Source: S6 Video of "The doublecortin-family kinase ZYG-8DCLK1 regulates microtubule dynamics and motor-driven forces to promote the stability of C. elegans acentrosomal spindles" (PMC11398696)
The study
The authors remove ZYG-8, a microtubule-associated kinase of the doublecortin family, from worm oocytes, whose meiotic spindles form without centrosomes, and test what it does there. ZYG-8 carries a degron tag, so adding auxin causes it to be degraded quickly.

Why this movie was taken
The worm was also treated with klp-18(RNAi), which depletes the motor KLP-18 (kinesin-12) so that oocytes build a spindle with one pole instead of two. Oocytes were dissected straight into medium containing 500 µM auxin and imaged immediately, so ZYG-8 is lost after such a spindle has formed. Green is GFP::tubulin (microtubules); magenta is mCherry::histone (chromosomes), brightened for visibility. Single panel, one oocyte spindle, spinning disk confocal, maximum intensity projection of a 15-slice stack with 1 µm steps. The printed clock runs from 0.0 to 15.0 min over 31 frames, about 0.5 min apart if evenly spaced (the methods give 20 s between stacks). Scale bar 5 µm.

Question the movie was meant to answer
What happens to the shape of a one-poled spindle, and to its chromosomes, when ZYG-8 is removed?

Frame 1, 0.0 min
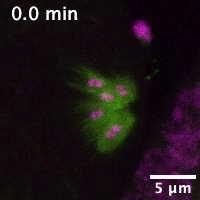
The oocyte has built its meiotic spindle without centrosomes, so motors and crosslinkers must gather and organize the microtubules. In other work on worm oocytes, KLP-18 sorts microtubule minus ends outward so that two poles can form. When it is depleted, minus ends collect at one central pole and plus ends radiate outward, with the chromosomes arrayed around that pole (PMC4481507). ZYG-8 is degraded here after such a spindle has formed, which tests whether the finished structure still needs it. With no opposing pole, any change in shape would reflect forces among microtubules of one aster rather than between two poles.

The spindle is still one coherent array, about 7 by 9 µm. GFP::tubulin fills its body, and fine bundles splay past the chromosomes on one side, probably plus-end-outward fibers. The opposite edge, facing the cortex, has a notch, and several chromosomes point their long axes roughly toward that region, so the pole probably lies near it. I can't tell whether the notch is an early effect of ZYG-8 loss or just this spindle's starting form.

Five two-lobed histone bodies are resolved, about 1.3 to 2 µm long; a sixth may be hidden in projection. A compact histone mass sits at the oocyte's edge, with specks of GFP::tubulin between it and the spindle, as expected for a first polar body and midbody remnants. Extrusion is possible without a bipolar spindle in klp-18 mutants (PMC7571700), though it often fails after klp-18(RNAi) (PMC4481507). If it is a polar body, this is meiosis II and the bodies are joined sister chromatids rather than bivalents.

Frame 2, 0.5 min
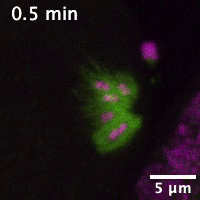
The spindle holds together over this first half minute, and its lower lobe shifts relative to the rest. The paired chromosomes all move toward the notched side, mostly by 0.3 to 0.8 µm, which is largely drift of the whole array. The one nearest the middle of the splayed side moves about 1.2 µm, so it has probably been carried inward or tilted in depth. Beside the lowest pair, the lobe extends to a blunter point past the notch, and its GFP::tubulin looks denser, while the fibers splaying past the chromosomes look fainter. Microtubules may be sliding or bundling within the lobe, but one interval cannot separate that from the spindle rotating in projection.

All five pairs remain single bodies, but the lowest lengthens from about 2 to 2.5 µm along its axis. Its partners may be starting to part, or tilting or a hidden neighbour may make it look longer.

The compact histone mass moves about 2.3 µm along the oocyte's edge, much farther than the spindle. It is therefore not held by the spindle, which suits a polar body lying outside the oocyte.

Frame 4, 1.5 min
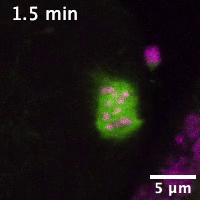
The spindle compacts while its paired chromosomes begin to come apart. The notch largely fills in first, by 1.0 min. By 1.5 min the array is a dense block, shortened from about 9 to 7 µm, with most of the splayed fibers gone. GFP::tubulin is brighter, so the microtubules are probably pulled in and bundled more tightly while outlying plus ends depolymerize; some of the change may be rotation. A small pointed tip survives beside the lowest pair, but with the notch gone its link to the pole is weaker evidence.

By 1.0 min the pairs stretch along their axes, one from about 1.4 to 2 µm and the lowest to nearly 3 µm, perhaps because the hidden sixth overlaps it. By 1.5 min the stretched pair above the lowest reads as two spots about 1.5 µm apart. Several pairs spread across the short axis, toward and away from the former notch, which suggests their partners are starting to separate; in meiosis II these would be sister chromatids. In other worm oocytes the spindle shrinks as anaphase begins (PMC4481507), so this may be anaphase rather than ZYG-8 loss alone. A second pole is not yet evident.

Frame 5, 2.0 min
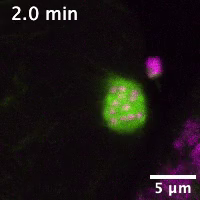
The spindle continues into what looks like early anaphase, with its microtubules drawing into a rounder, denser mass while the paired chromosomes keep separating. The tip beside the lowest pair and the angular corners are gone, leaving a smooth outline about 5 by 6.5 µm. The long axis keeps shortening, by about 0.6 µm in this half minute, and GFP::tubulin is brighter inside, so contraction and probably bundling go on together. Only a faint fringe remains of the splayed fibers, and no focused pole, single or paired, can be made out.

The histone row at the lower end lengthens from about 2.2 to 2.9 µm and now resolves into four bodies, perhaps two overlapping pairs coming apart. The uppermost pair also widens slightly, while the pair nearest the former notch closes up in projection, probably by tilting. About ten or eleven bodies are now distinguishable, near the twelve expected if all six pairs split. They remain scattered rather than gathering at one pole, but two organized sets have not yet formed.

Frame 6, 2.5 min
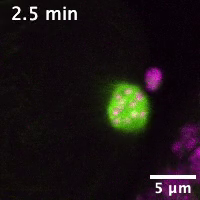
The spindle goes on shortening without a break while its chromosomes stay separated. Its long axis falls from about 6.4 to 5.8 µm and its width barely changes, leaving a nearly round array. Most of the loss is at the end nearest the probable polar body, where the edge retracts more than the outermost chromosomes move. Microtubules there are probably depolymerizing or being drawn inward, though tilt could contribute. Short fibers still fringe part of the surface, with no focused pole.

About ten or eleven histone bodies remain. The lower four break their line but still span about 2.8 µm, so they rearrange without spreading farther. The bodies now hint at two loose, uneven groups across the short axis, with less histone between them. This could be sister chromatids moving apart, but chance overlap in projection could look the same. Neither group is ordered enough to call an anaphase set, and nothing shows chromosomes converging on one pole.

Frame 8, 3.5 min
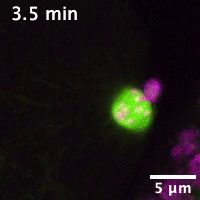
The spindle's chromosomes are sorting into two clearer groups, which strengthens the anaphase reading. On the side of the former splayed fibers, bodies that spanned about 3 µm at 3.0 min draw into a cluster about 2 µm long. About five others form an arc across the array, on the side of the probable polar body, with its centre about 2 µm from the cluster. The uppermost pair, if I follow it correctly, widens from about 1.2 to 2 µm as its partners join opposite groups, as expected for separating sister chromatids. Rotation could sharpen the grouping but cannot easily explain gathering and widening together. One body low between the groups remains ambiguous.

GFP::tubulin still fills the array without a focused pole, and the long axis shortens more slowly, from about 5.8 to 5.2 µm over the minute. The fringe of fibers is nearly gone, so outlying microtubules have probably depolymerized or been drawn inward. Faint long fibers elsewhere are probably cytoplasmic microtubules.

The probable polar body moves about 1 µm and meets the spindle edge in projection from 3.0 min, which does not establish contact.

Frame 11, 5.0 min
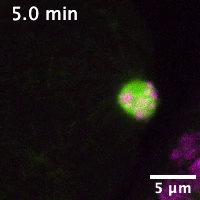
The spindle keeps contracting into a nearly round ball about 4.5 µm across, with no focused pole or renewed plus-end fibers. Its splayed one-sided form is therefore gone, and no bipolar midzone can be made out.

The chromosomes separate more clearly: by 4.5 min the interior group condenses into one cluster, about 2 µm from the group on the cortical side, over which the probable polar body now projects. At 5.0 min both groups persist, the interior cluster and an arc of small bodies along the cortical edge. A broad, dim patch of histone also appears between them, reaching the spindle's lower margin, just as the polar body disappears from the upper edge. The total histone signal does not fall, so the polar body has most likely come to lie over or under the spindle rather than left the imaged depth. The spindle, lying near the oocyte's edge, shifts about 1.2 µm after 4.0 min, so it has probably turned in depth, which would bring the polar body across it. The two-group anaphase reading therefore survives, and chromosomes dispersing within the ball is the less likely account.

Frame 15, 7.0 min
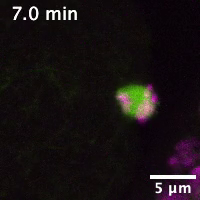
The spindle now looks more like an anaphase array: two facing chromosome sets with microtubules between them. Between 5.5 and 6.5 min, the compact cluster on the oocyte's interior side opens into a bar about 2 µm long. The cortical set lines the opposite face, and its outermost bodies protrude past the tubulin. The broad histone patch, probably the polar body seen through the spindle, draws away from the interior set, leaving a GFP::tubulin-filled gap, and lies against the lower end of the cortical set.

Leaving that patch out, the two sets lie about 2.9 µm apart at 7.0 min, against about 2.7 µm a minute earlier. The array has flattened along their length to roughly 3.6 µm, with little change across the gap, and its total GFP::tubulin has fallen by about 30% since 5.0 min, so lateral microtubules are probably being lost, though bleaching may add to it. In other worm oocytes, microtubules between separating chromosomes push them apart in anaphase (PMC5684144). Similar outward sliding without KLP-18 is plausible here, perhaps released by ZYG-8 loss, but the separation is modest and turning contributes. Neither side shows a focused pole, so this is two-sided chromosome organization, not proven bipolarity. Bodies within each set are too merged to test equal segregation.

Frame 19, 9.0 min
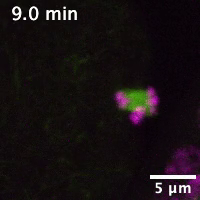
The spindle's two chromosome sets draw farther apart as its microtubule core shrinks, and the probable polar body emerges from behind or in front of it. By 8.0 min the broad histone patch has parted from the cortical set and become a compact body, about 2.4 by 1.5 µm, at the array's lower margin. Its size resembles that of the mass seen outside the oocyte before 4.0 min. The interior and cortical sets together carry nearly as much histone signal as the spindle's own chromosomes did at the start, so the third body need not be spindle chromosomes.

The cortical bodies line up as a bar about 3 µm long. The interior and cortical sets, about 2.9 µm apart at 7.0 min, reach about 3.3 µm, and the interior set moves out to the tubulin edge.

GFP::tubulin dims and the array narrows from about 4 to 3 µm along the sets, while the gap between them stays filled. Microtubules are probably being lost overall while those between the sets push outward. In other work, kinesin-5 BMK-1 supplies such force when KLP-18 and dynein are removed (PMC8963883); nothing here identifies the motor.

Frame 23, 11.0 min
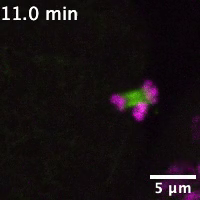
The two chromosome sets remain joined around a narrowing microtubule core, which supports an anaphase-like array. Between 9.0 and 10.5 min, the whole arrangement turns by about 17° with little change in the distances between its parts. The probable polar body turns with the two sets, so it is held against the array or both are carried by the oocyte turning; this does not by itself make it part of the spindle.

The microtubules between the interior and cortical sets narrow from about 2.7 to 1.9 µm, yet stay bright. Lateral microtubules are probably being lost or bundled into this core; a faint tubulin spot left where the array's lower cortical corner had been may be a remnant. The two sets separate only slightly, from about 3.3 to 3.6 µm, so outward sliding is slow. The core bridges these two sets, while the polar body lies at its side, so a third functional pole is not shown.

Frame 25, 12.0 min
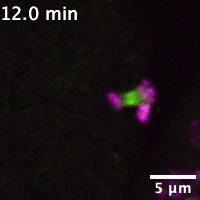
The array still looks like anaphase, and the probable polar body now lies with the cortical set rather than beside the microtubule core. Its distance from the interior set grows from about 2.6 to 3.4 µm, mostly after 11.5 min, and its upper end meets the lower end of the cortical set. The two main sets stay about 3.6 µm apart, so the outward movement between them has stalled over this minute.

Turning about the array's axis probably carries the polar body round to the cortical side, because the cortical set simultaneously broadens and partly overlaps the tubulin, as if seen more face-on. That is where a first polar body would be expected, outside the oocyte beyond the cortical chromosomes.

The core changes too: its GFP::tubulin brightens by about a fifth while its bright part shortens from about 3.2 to 2.6 µm and narrows to about 1.6 µm. Microtubules between the sets are probably packing into a denser central bundle, though turning may also stack them in projection.

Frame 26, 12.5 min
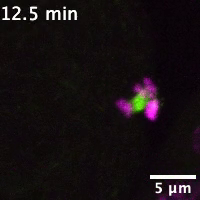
The array turns as a unit rather than taking another step of anaphase. In half a minute the line from the interior to the cortical set swings by about 25°, and the microtubule core swings with it, now pointing more toward the cortical set. The core keeps nearly the same size, about 2.5 by 1.7 µm, while its GFP::tubulin continues to brighten, so there is no clear sign that it is being seen end-on; tighter packing of its microtubules is at least as likely. The interior and cortical sets drop from about 3.6 to 3 µm apart, probably because their axis tips somewhat in depth, since an actual collapse would not explain the simultaneous turning.

The cortical set opens, with one body standing apart on its interior side, and at least three bodies can be made out. The probable polar body still meets this set's lower end but now faces the interior set across the core. Its histone signal rises abruptly by about a third, as if turning has brought it nearer the objective or out from behind other material, while the interior set brightens less.

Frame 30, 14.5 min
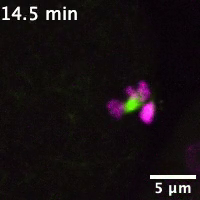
The array behaves like a late anaphase whose two chromosome sets have nearly stopped separating while their shared microtubule core thins. From about 13.5 min the core reshapes slightly into a spindle-shaped bundle, about 2 µm long and 1.3 µm wide, pointing more toward the interior set. It stays bright, so its microtubules are probably being bundled more tightly as lateral ones are lost. The interior set stays about 3 µm from the cortical set. It moves farther from the probable polar body, from about 2.9 to 3.4 µm, so the array is shifting away from that body more than it is elongating.

The polar body loses its visible contact with the core, and by 14.0 min a narrow gap also parts it from the cortical set. Its compact shape and much stronger histone signal suit a separate, densely packed chromatin mass. The interior set rounds and dims without losing much total histone signal, through turning or slight decondensation.

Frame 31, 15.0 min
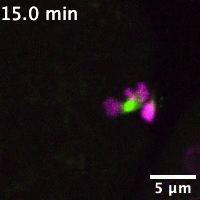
The array moves away from the probable polar body, with the interior set, the microtubule core and, less so, the cortical set all shifting toward the oocyte's interior. The interior set's distance from the polar body grows from about 3.4 to 3.9 µm, while its distance from the cortical set stays near 3.1 µm. This step is therefore mostly movement or turning of the whole array rather than sliding within the core. The core stays bright at its interior end and tapers toward the junction of the other two groups. Faint GFP::tubulin along the polar body's edge leaves open a link to the array.

Over 15 min the one-poled spindle collapsed, then its chromosomes parted into two sets around a shared core. In other work, chromosomes on KLP-18-depleted spindles move toward the single pole at anaphase (PMC4481507); here they did not converge. That fits ZYG-8 restraining outward sliding forces, but this is one oocyte, ZYG-8 loss is not measured in it, and two focused poles never became visible.

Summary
Worm oocytes build spindles without centrosomes, so motors and crosslinkers must organize the microtubules. In other work, KLP-18 depletion leaves minus ends gathered at one pole. At 0.0 min this oocyte had one coherent array, about 7 by 9 µm, with fibers splaying past five resolved, paired chromosomes; its pole was inferred rather than seen as a sharp focus. A compact histone mass at the oocyte's edge was probably the first polar body, which would make this meiosis II and the pairs sister chromatids. From 0.5 min the array shrank steadily, losing its splayed fibers while GFP::tubulin brightened, and by 2.0 min ten or eleven histone bodies had appeared, so the pairs were probably separating. By 3.5 min they were sorting into an interior and a cortical set, and by 5.0 min the array was a ball about 4.5 µm across. The two sets lay about 2 µm apart at 3.5 min, 2.9 µm at 7.0 min and 3.6 µm at 11.0–12.0 min, while the core between them narrowed, as in late anaphase. The polar body passed over or under the spindle from about 4.5 min and re-emerged beside it by 8.0 min. Separation then stalled, and by 15.0 min a thin, bright core remained between the two sets. Turning in depth probably accounts for some of these changes.

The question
The movie answers partly. After auxin, the one-poled spindle did not keep its splayed shape: it rounded up (0.0 to 5.0 min), then became a microtubule core between two chromosome sets (7.0 to 12.0 min). The chromosomes moved to opposite sides and did not converge on one pole, which suggests outward forces acting within the array and fits ZYG-8 normally restraining them. Companion movies sharpen this. Without auxin, a klp-18(RNAi) oocyte kept one aster for 15 min, with paired chromosomes moving inward. In oocytes also lacking BMK-1, the array rounded into a ball about 6 µm across with or without auxin, and no two sets moved apart. Rounding alone is therefore not specific to ZYG-8 loss; the outward separation is the more telling change. These are single examples, probably at different stages. This movie does not show two focused poles or measure ZYG-8 loss, and anaphase began almost at once, so it cannot date the change to ZYG-8 loss or exclude some two-sidedness already present at the start.

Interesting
1. Chromosome sets moved apart across a microtubule-filled gap despite KLP-18 depletion (3.5–11.0 min). Kinesin-5 BMK-1 can separate chromosomes when KLP-18 and dynein are both removed (PMC8963883), and the companion movie lacking BMK-1 shows no such separation after auxin. I am confident of the separation and fairly confident that BMK-1 matters. Marking minus ends would show whether two poles form.

2. Compaction and splitting of the pairs began together (0.5–2.0 min). Cell-cycle progression may drive the collapse, since a comparable rounding occurs without auxin. The coincidence is clear but its cause is not. Adding auxin to metaphase-arrested, one-poled spindles (for example with emb-30(RNAi)), alongside auxin-free controls entering anaphase, would separate these.

3. The third histone body (8.0–15.0 min) is very likely the polar body rather than missorted chromosomes: it reappears where the mass vanished, with a similar size, and the other two sets nearly account for the spindle's histone. It turned with the array but ended apart from the core, so whether it touches or disturbs the spindle is unknown. Tracking it through the original z-stacks with a membrane marker would decide.

